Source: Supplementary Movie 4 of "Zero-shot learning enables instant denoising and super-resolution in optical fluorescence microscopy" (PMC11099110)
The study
The authors develop ZS-DeconvNet, a neural network trained without ground-truth images to denoise and sharpen fluorescence microscope images, and test it on several microscopes and specimens.

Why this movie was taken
It applies the method to vesicles of the endolysosomal system in a living, gene-edited SUM-159 cell (human line) with tagged proteins at endogenous levels. Green: EGFP-Rab11, recycling endosomes (REs). Magenta: tagged Lamp1, lysosomes or late endosomes (LEs); the text says mCherry, but the methods and a table say Halo with a dye. Two-colour TIRF-mode imaging, one pair about every 0.33 s, 1,499 time points. The opening view is split into panels labelled Wide-field and RL Deconv. (a conventional deconvolution). A later layout has the whole outlined cell at left, with coloured boxes, and magnified tracking windows at right: LEs above, REs below. Track colour gives time (0-100 s for LEs, 0-20 s for REs). Scale bars: 3 µm whole cell; 1 or 2 µm in windows. The file may repeat or hold frames, so use the printed clock.

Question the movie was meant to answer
How do individual REs and LEs move over time, and how do the image-processing methods compare in showing them?

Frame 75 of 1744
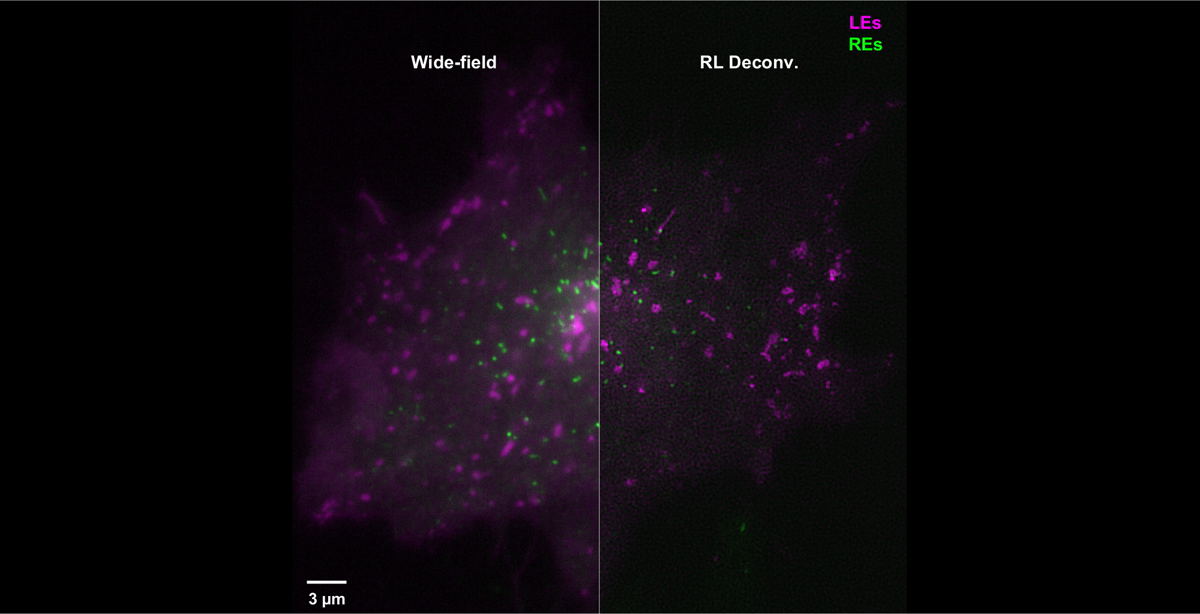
This SUM-159 cell is running two endosomal routes side by side, and at this moment both populations are concentrated beside the cell centre yet extend outward. Rab11, a small GTPase, marks recycling endosomes, which in other cells return internalised receptors and membrane to the surface. Lamp1, a heavily glycosylated membrane protein, marks late endosomes and lysosomes, where cargo is degraded. Both kinds of carrier are known to ride microtubules, outward mainly on kinesins and inward on dynein, with pauses and tethering between runs. Because the tags report endogenous protein levels, trafficking should be less distorted than under overexpression, and the experiment will ask how individual carriers of each class move.

Rab11 carriers are small dots and short rods, densest around a bright juxtanuclear-looking Lamp1 cluster, probably near the microtubule-organising centre. Lamp1 compartments are larger and more varied, including elongated or tubular forms, and reach the cell margins and protrusions. The two markers mostly label separate structures, consistent with distinct compartments. A single frame cannot show which are moving, and TIRF-mode illumination favours those near the basal membrane. Haze in the wide-field half blurs the central cluster, while deconvolution adds grain that could pass for faint vesicles.

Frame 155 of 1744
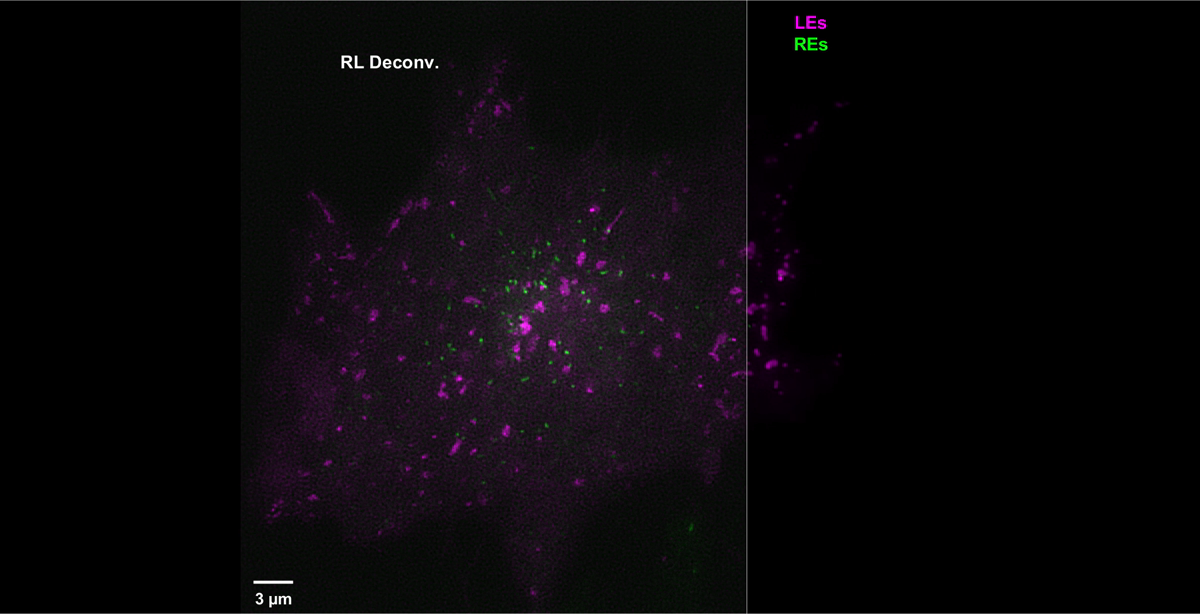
The cell has not visibly moved on: the same Rab11 carriers and Lamp1 compartments keep their places relative to one another, so the movie appears to be holding one moment while the processing changes. Stillness here says nothing about motor activity or tethering.

With haze reduced across the whole cell, the central Lamp1 mass separates into several closely packed compartments, with small Rab11 carriers gathered beside them. That fits late endosomes and lysosomes collecting near a microtubule-organising centre, next to a recycling pool that in many cells occupies the same region, though microtubules are not labelled. One slender Lamp1 tubule toward the upper margin has a Rab11 spot at its inner end. This could be a contact or chance overlap; only co-movement would distinguish them.

At the far margin, an unlabelled third rendering retains the larger Lamp1 compartments but loses the grain between them, supporting the earlier caution about counting faint specks as vesicles.

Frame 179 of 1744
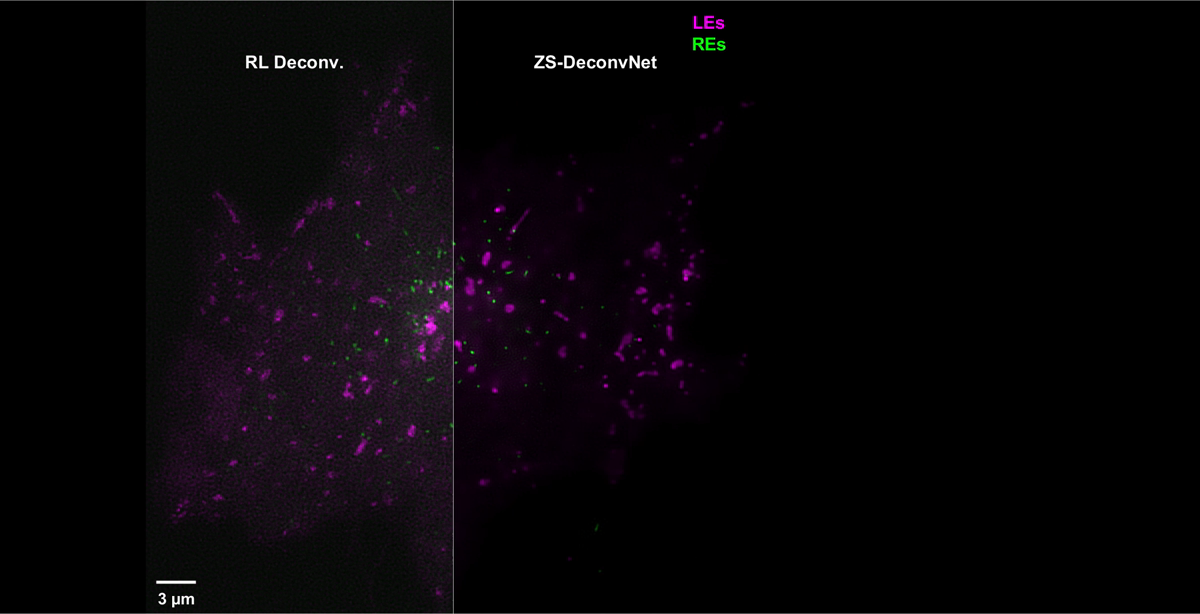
The cell again shows no organelle movement: each Lamp1 compartment and Rab11 carrier keeps its place relative to its neighbours while the comparison sweeps inward from one margin. The third rendering, now labelled ZS-DeconvNet, therefore tests which structures are robust, not how they travel.

The Lamp1 tubule keeps its Rab11 spot in this rendering too, so deconvolution grain is an unlikely source of that pairing, though contact and chance overlap remain possible. With the grain gone, Rab11 carriers still thin out toward this margin while Lamp1 compartments, some elongated, stay numerous there. That suggests the two routes really are distributed differently near the basal membrane: recycling carriers mostly central, with a substantial late endosome and lysosome pool at the periphery, probably placed there by outward microtubule transport.

Some of the diffuse signal removed may be real, since Rab11 is known to cycle between membranes and cytosol; this view favours vesicles over any soluble pool.

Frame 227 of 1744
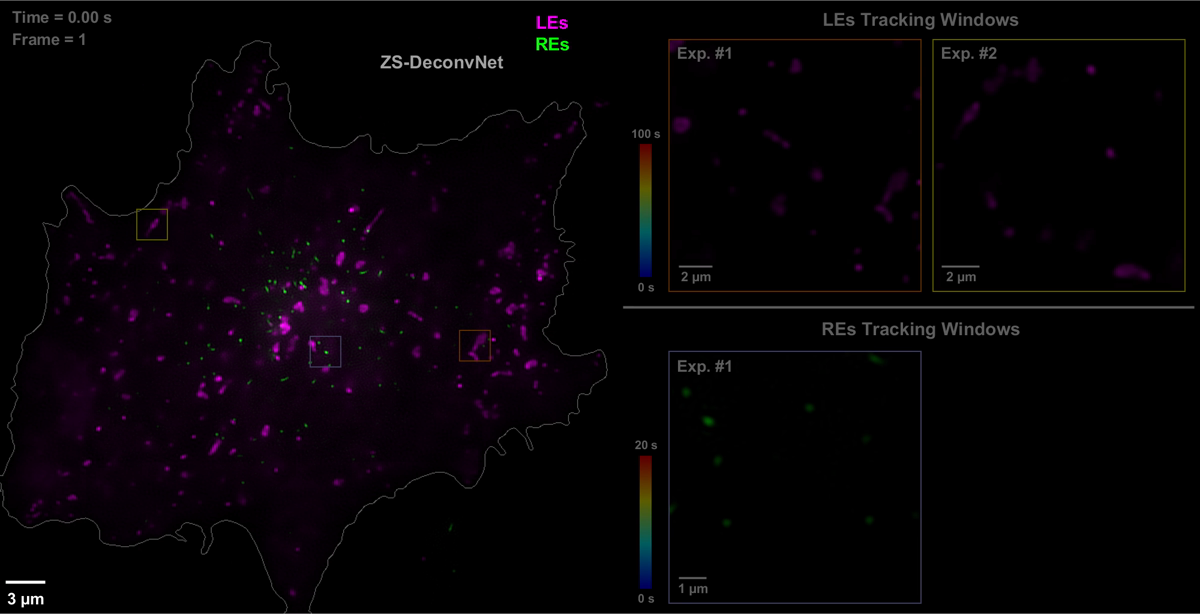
The cell is still at its first time point: the printed clock reads 0.00 s, so the unchanged positions of both organelle classes show the held image, not paused motors. What is new is the whole cell in one rendering. Rab11 carriers thin out from the centre on every side, while Lamp1 compartments continue into the protrusions and along the concave edges between them, so the different distribution noted earlier at one margin is cell-wide near the basal membrane. Spreading lysosomes outward could support peripheral exocytosis or nutrient signalling, as known in other cells, but neither is measured here.

The Lamp1 examples chosen for tracking lie near the periphery and the Rab11 example near the centre, so any speed difference could partly reflect location. The longer time scale for Lamp1, 100 s against 20 s, probably anticipates longer-followed compartments and briefer Rab11 runs, but no tracks exist yet. A few Rab11 spots beyond the outline may belong to a neighbouring cell.

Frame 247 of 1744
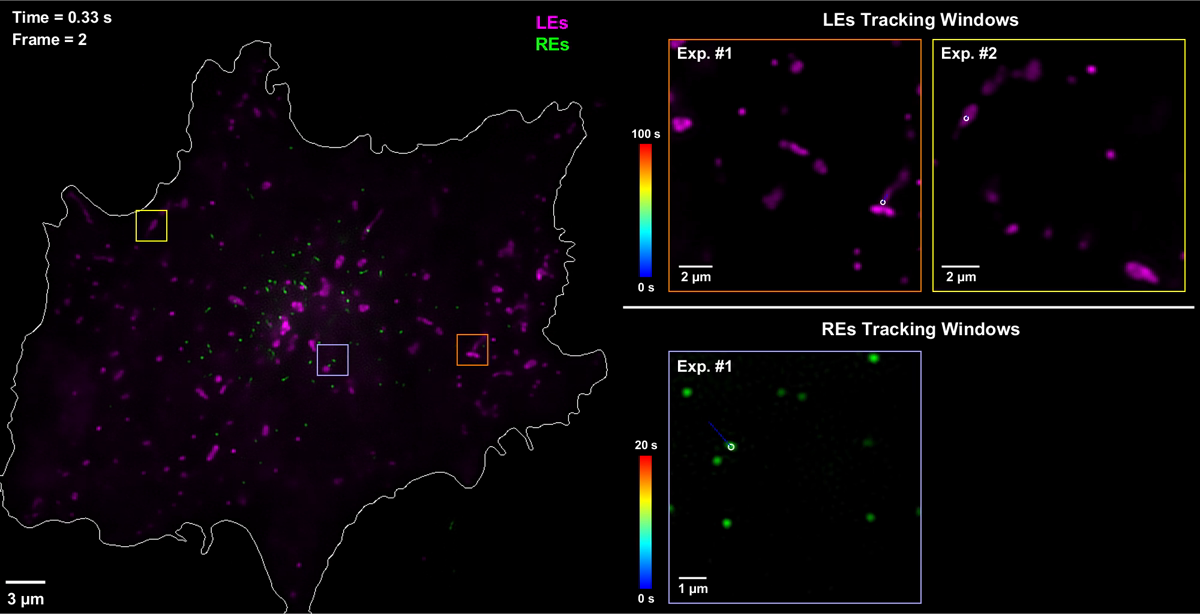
The cell is now moving in real time, and one Rab11 carrier is already probably on a fast run. In the first 0.33 s it jumps about 0.8-1.2 µm away from the juxtanuclear cluster, roughly 2.5-3.5 µm/s (a range, because the whole-cell and window scale bars disagree about 1.5-fold). Several Rab11 spots nearby keep their places, so drift of the whole cell cannot explain it. That is faster than diffusion would usually carry a vesicle and fits motor transport on a microtubule, probably outward on kinesin. Its earlier elongation along the same direction may be motion during exposure or a stretched carrier. Two time points cannot establish a sustained run, and the tracker could have linked two different vesicles.

The peripheral Lamp1 compartments shift less but change shape: the tracked branched one gains a brighter crosswise lower end as its upper arm thins. This could be pulling by motors, contact with a neighbour, or movement toward the membrane in TIRF. No fission or fusion is clear.

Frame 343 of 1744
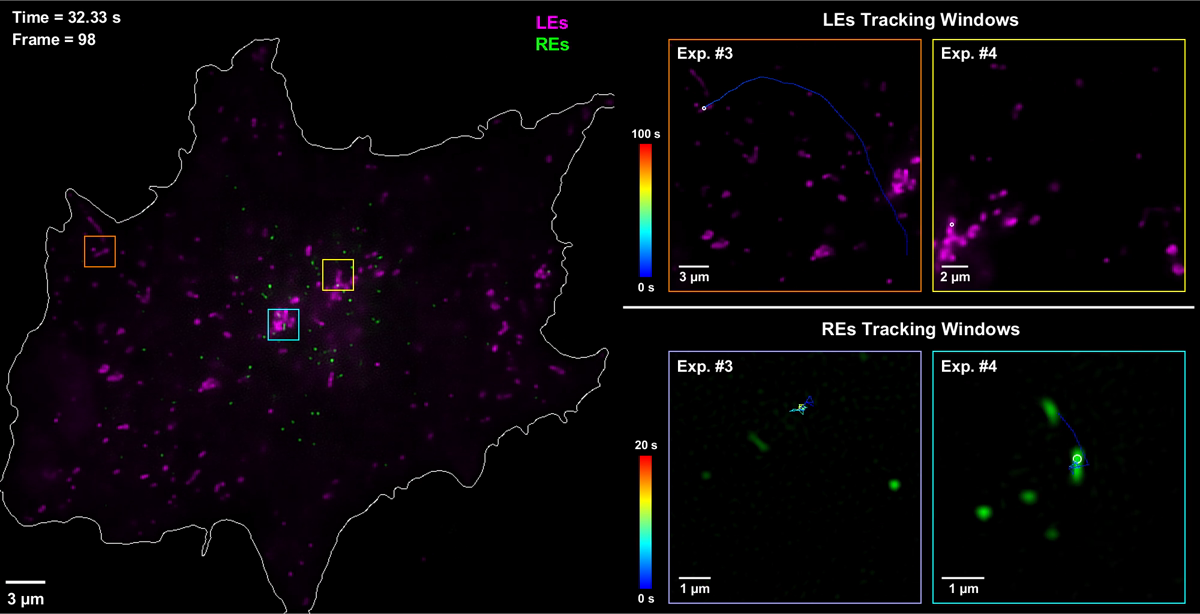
The cell is moving both organelle classes in motor-like bursts, with carriers switching between long runs, reversals and confinement. The first Rab11 carrier finished its run by about 2.3 s after 5-7 µm, moving at 3-4.5 µm/s, then held still until it vanished near 8 s. A second ran toward the periphery and returned by about 8 s along a separate, roughly parallel path, perhaps on another microtubule. A third stayed within about 1 µm for some 16 s, which suggests tethering or confinement.

The Lamp1 tubule paired with a Rab11 spot draws away inward by about 3 s while the spot stays put. The two were therefore not stably joined; brief contact or chance overlap explains the pairing.

The branched Lamp1 compartment set off at about 4 s and ran 7-10 µm inward by 9 s. Another lingered at the periphery for about 11 s, ran inward until 18 s, then nearly retraced its path outward; opposing dynein and kinesin on one microtubule or bundle would explain this. A third started just beyond the central cluster, passed it and arced to the far margin within about 12 s, averaging roughly 2 µm/s before slowing. Lysosomes can therefore resupply the periphery within seconds, although these selected tracks cannot show how often.

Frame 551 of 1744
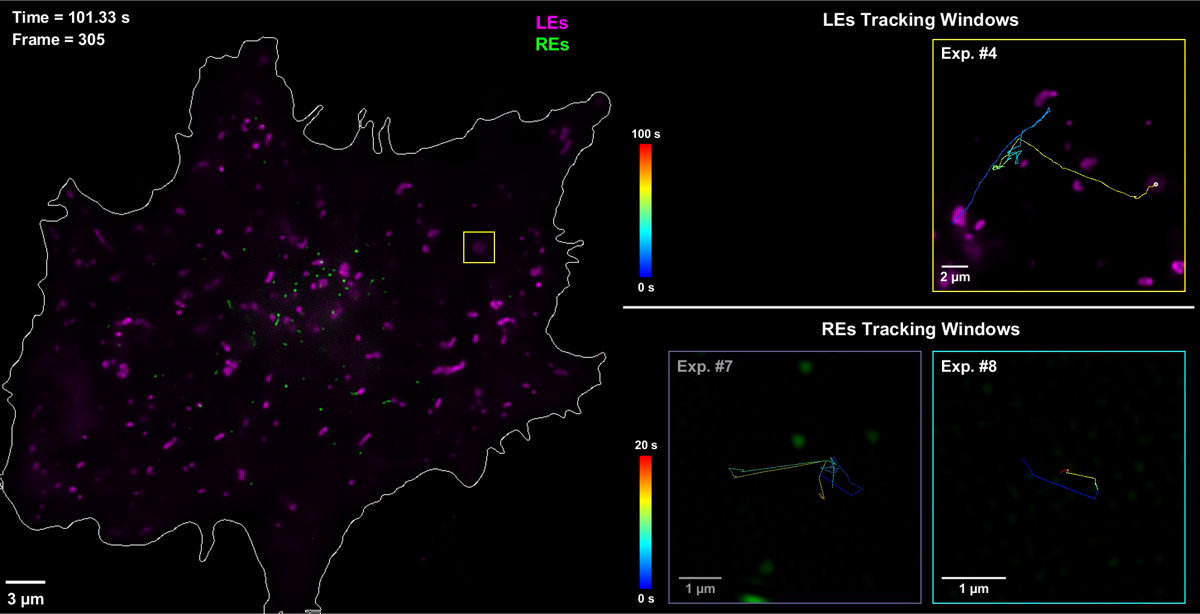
Both organelle classes are alternating transport with pauses, and individual carriers often leave a pause in a new direction. One Lamp1 compartment left the central cluster after 42 s, ran 8-10 µm outward by 54 s, returned partway by about 60 s and stayed near one spot until about 90 s. By 101 s it had run a similar distance toward the margin by another path, as expected if it switched microtubules, perhaps at a crossing. The compartment that had reached the opposite margin moved along that margin, then ran 5-7 µm inward from 70 to 74 s and turned back outward, so peripheral delivery is reversible.

Rab11 carriers do likewise on a shorter scale: one left a knot of confined motion and ran on, while another repeatedly returned to one hub after excursions in different directions, suggesting a tether or microtubule junction. One ran in the outer cytoplasm, so recycling carriers are not confined to the centre. The last is a held tubule that shortens to a spot by about 92 s, stays bright for some 8 s and is lost within about a second; fusion, departure from the TIRF field or lost focus would fit.

The central Lamp1 cluster has loosened, through dispersal or movement out of focus.

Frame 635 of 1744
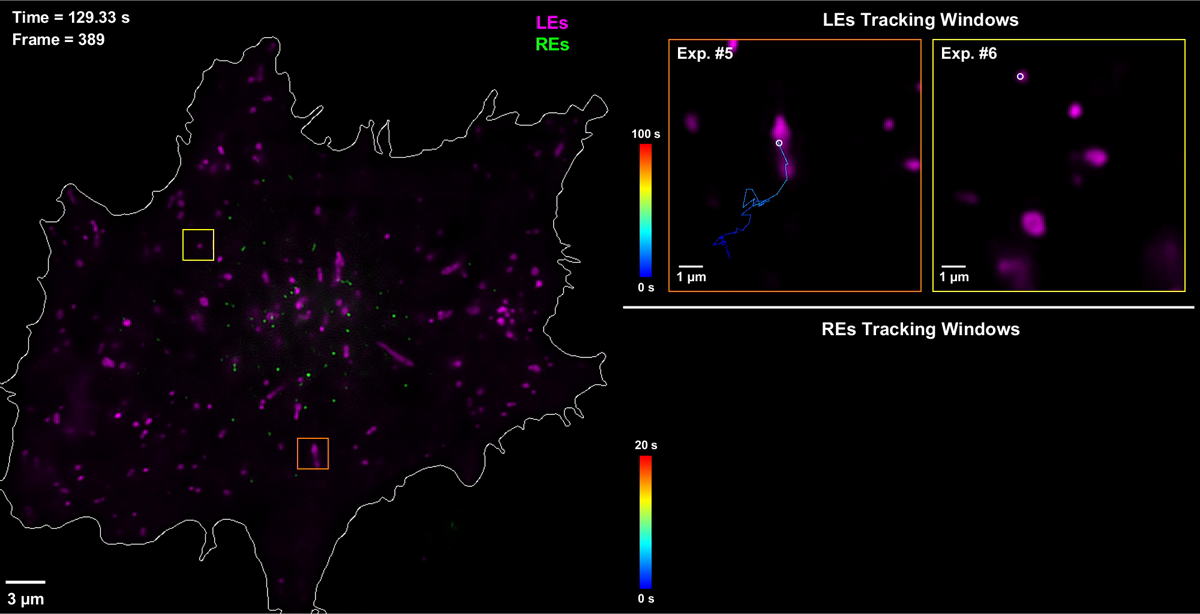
The cell is still mixing runs with pauses, and one Lamp1 compartment now changes shape as it travels inward. At the base of the lower protrusion it begins compact at 106 s, brightens and stretches by 115 s, looks lobed while looping locally until 125 s, then moves several micrometres from its start toward the cell centre by 129 s. Its long axis turns to follow the path, with a brighter leading end and a dimmer tail, as expected if motors pull membrane along a microtubule. Closely attached compartments moving together would look similar.

Meanwhile, the Lamp1 compartment delivered toward the opposite margin barely moves from 101 to 120 s, and a small one on the other side holds its place as neighbours rearrange, suggesting local tethering rather than a cell-wide stop.

Two bright Rab11 carriers make short runs, one of them outward, then vanish within about 5 s. Fusion with the plasma membrane is possible, but no spreading burst is seen; departure from the TIRF field is equally plausible.

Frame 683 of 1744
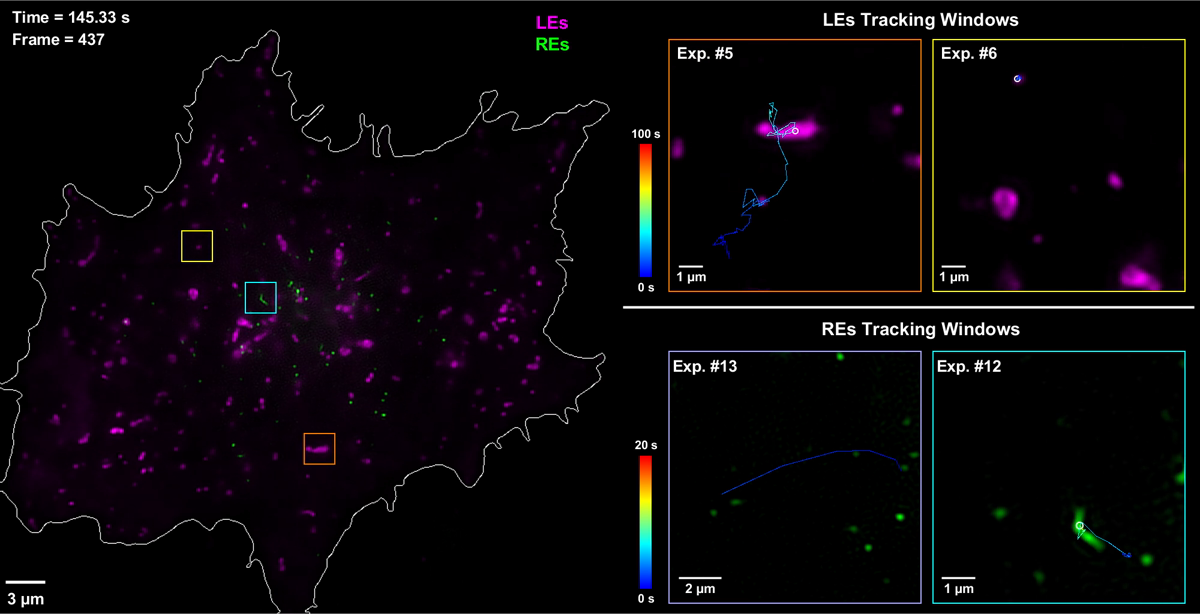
Two Rab11 carriers now leave the central region one after the other along nearly the same outward arc, the first from 131 to 133 s and the second from 136 to 138 s. They probably share one microtubule or bundle. Each covers about 6-10 µm (the scale bars disagree) in only about 2 s, at least 3 µm/s, which points to motor-driven delivery, probably by kinesin. Neither is visible at its endpoint a second later, so each fused, left the TIRF field or lost focus soon after arriving.

A third Rab11 carrier starts dim among several spots, creeps about 2 µm outward from 135 to 138 s, then stalls as a brighter, bent tubule nearly 2 µm long. Motors may be stretching it, or neighbouring carriers may have merged or docked; movement closer to the membrane in TIRF could add brightness.

The Lamp1 compartment stops its inward run by about 132 s, becomes branched at 140-143 s and ends stretched crosswise, roughly perpendicular to its approach. Motors engaging a crossing microtubule would explain this, although overlapping compartments could mimic branching. The small Lamp1 compartment stays put, strengthening the case for tethering, while a larger neighbour shows a dim core, consistent with Lamp1 in its limiting membrane.

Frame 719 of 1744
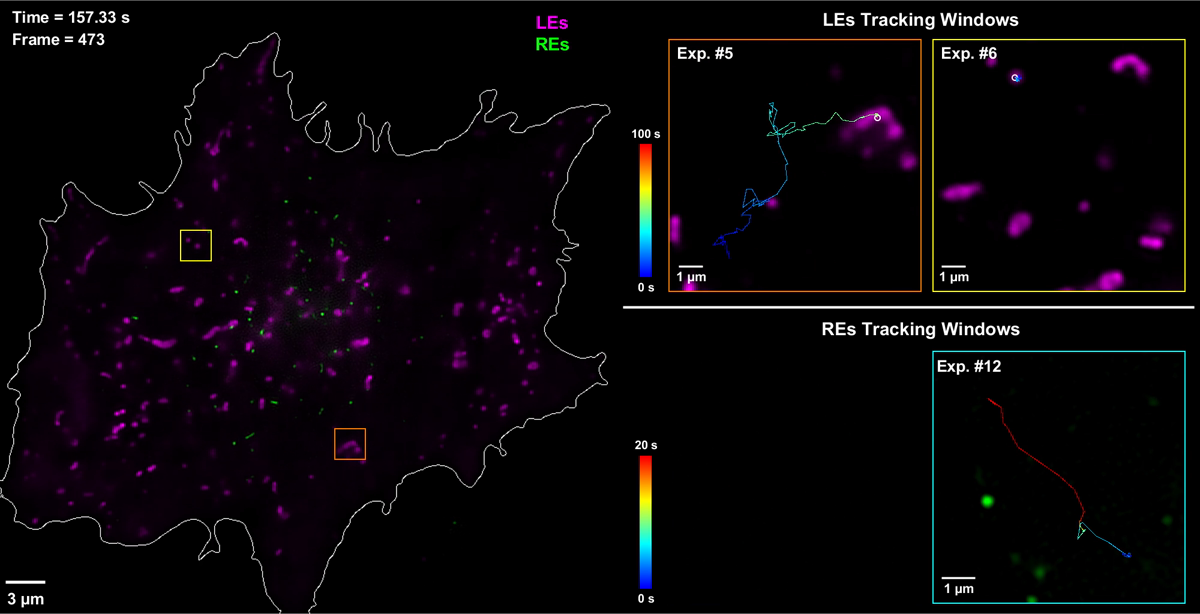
The stalled Rab11 carrier is released into a fast outward run, so its pause was reversible. It stays bent and nearly in place until 149 s, straightens by 151 s, then covers about 4 µm in the next 2 s as a short rod aligned with its path, at roughly 2 µm/s by the window scale. Nothing obvious remains at the stall site, which favours one carrier being held and then pulled free, probably by kinesin, though loss of part of the tubule cannot be excluded. By 155 s it is gone; fusion, exit from the TIRF field or lost focus would all fit.

The larger Lamp1 compartment now travels along the crosswise direction it had stretched into, supporting transfer to a crossing microtubule. It moves about 2.5 µm between 147 and 151 s, slows, then bends into a hook with dimmer Lamp1 bodies beside it by 157 s. These could be fragments or neighbours entering the TIRF field. The small Lamp1 compartment remains fixed while its neighbours move and change shape.

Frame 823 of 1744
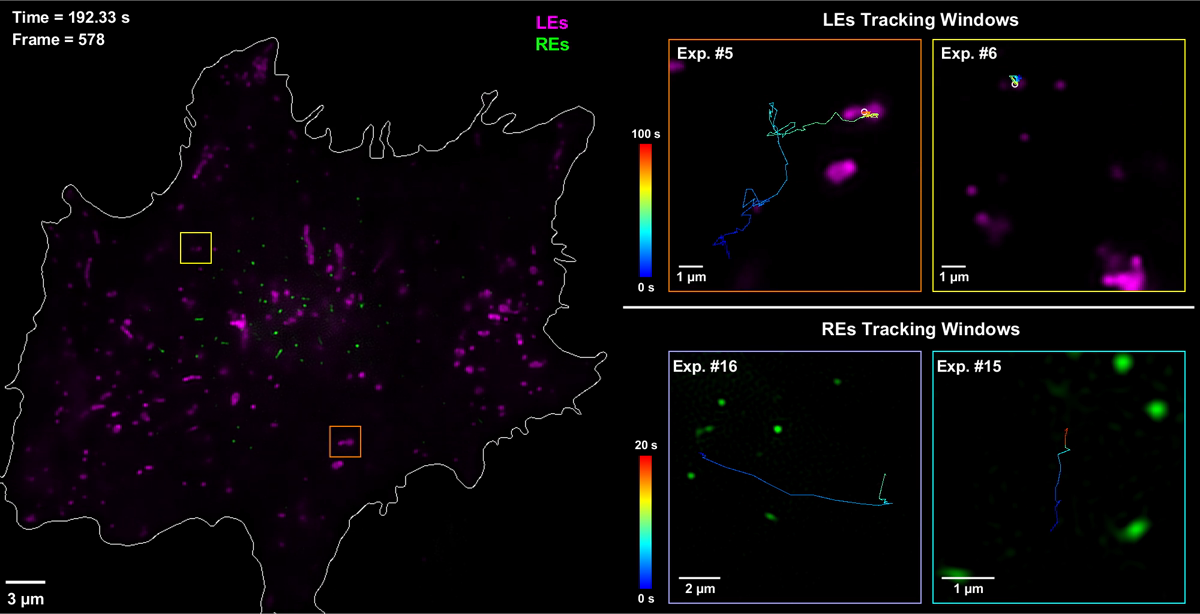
The cell now shows three different fates for Rab11 carriers. One waits until about 182 s, then covers 6.5-9.5 µm outward by 185 s, roughly 2-3 µm/s. It pauses, turns sharply for about 1 µm at 188-189 s and is gone by 191 s. The abrupt turn probably marks a switch to a crossing microtubule. Another makes a short run, then stalls as a bright two-lobed body for about 10 s and is lost between 172 and 174 s. A third stretches into a tubule nearly 2 µm long at 175 s, shortens by 180 s, dims to a spot and vanishes by about 190 s. Retraction, fission or tilting out of the TIRF field could all explain that, and no clear fusion burst is seen at any of the endpoints.

The travelling Lamp1 compartment has parked. It shuttles within about 1 µm, its hook now a short rod, while its former neighbours scatter. Whether those were fragments or separate compartments remains unresolved. The small Lamp1 compartment has stayed put for nearly 70 s, so local tethering remains the best explanation.

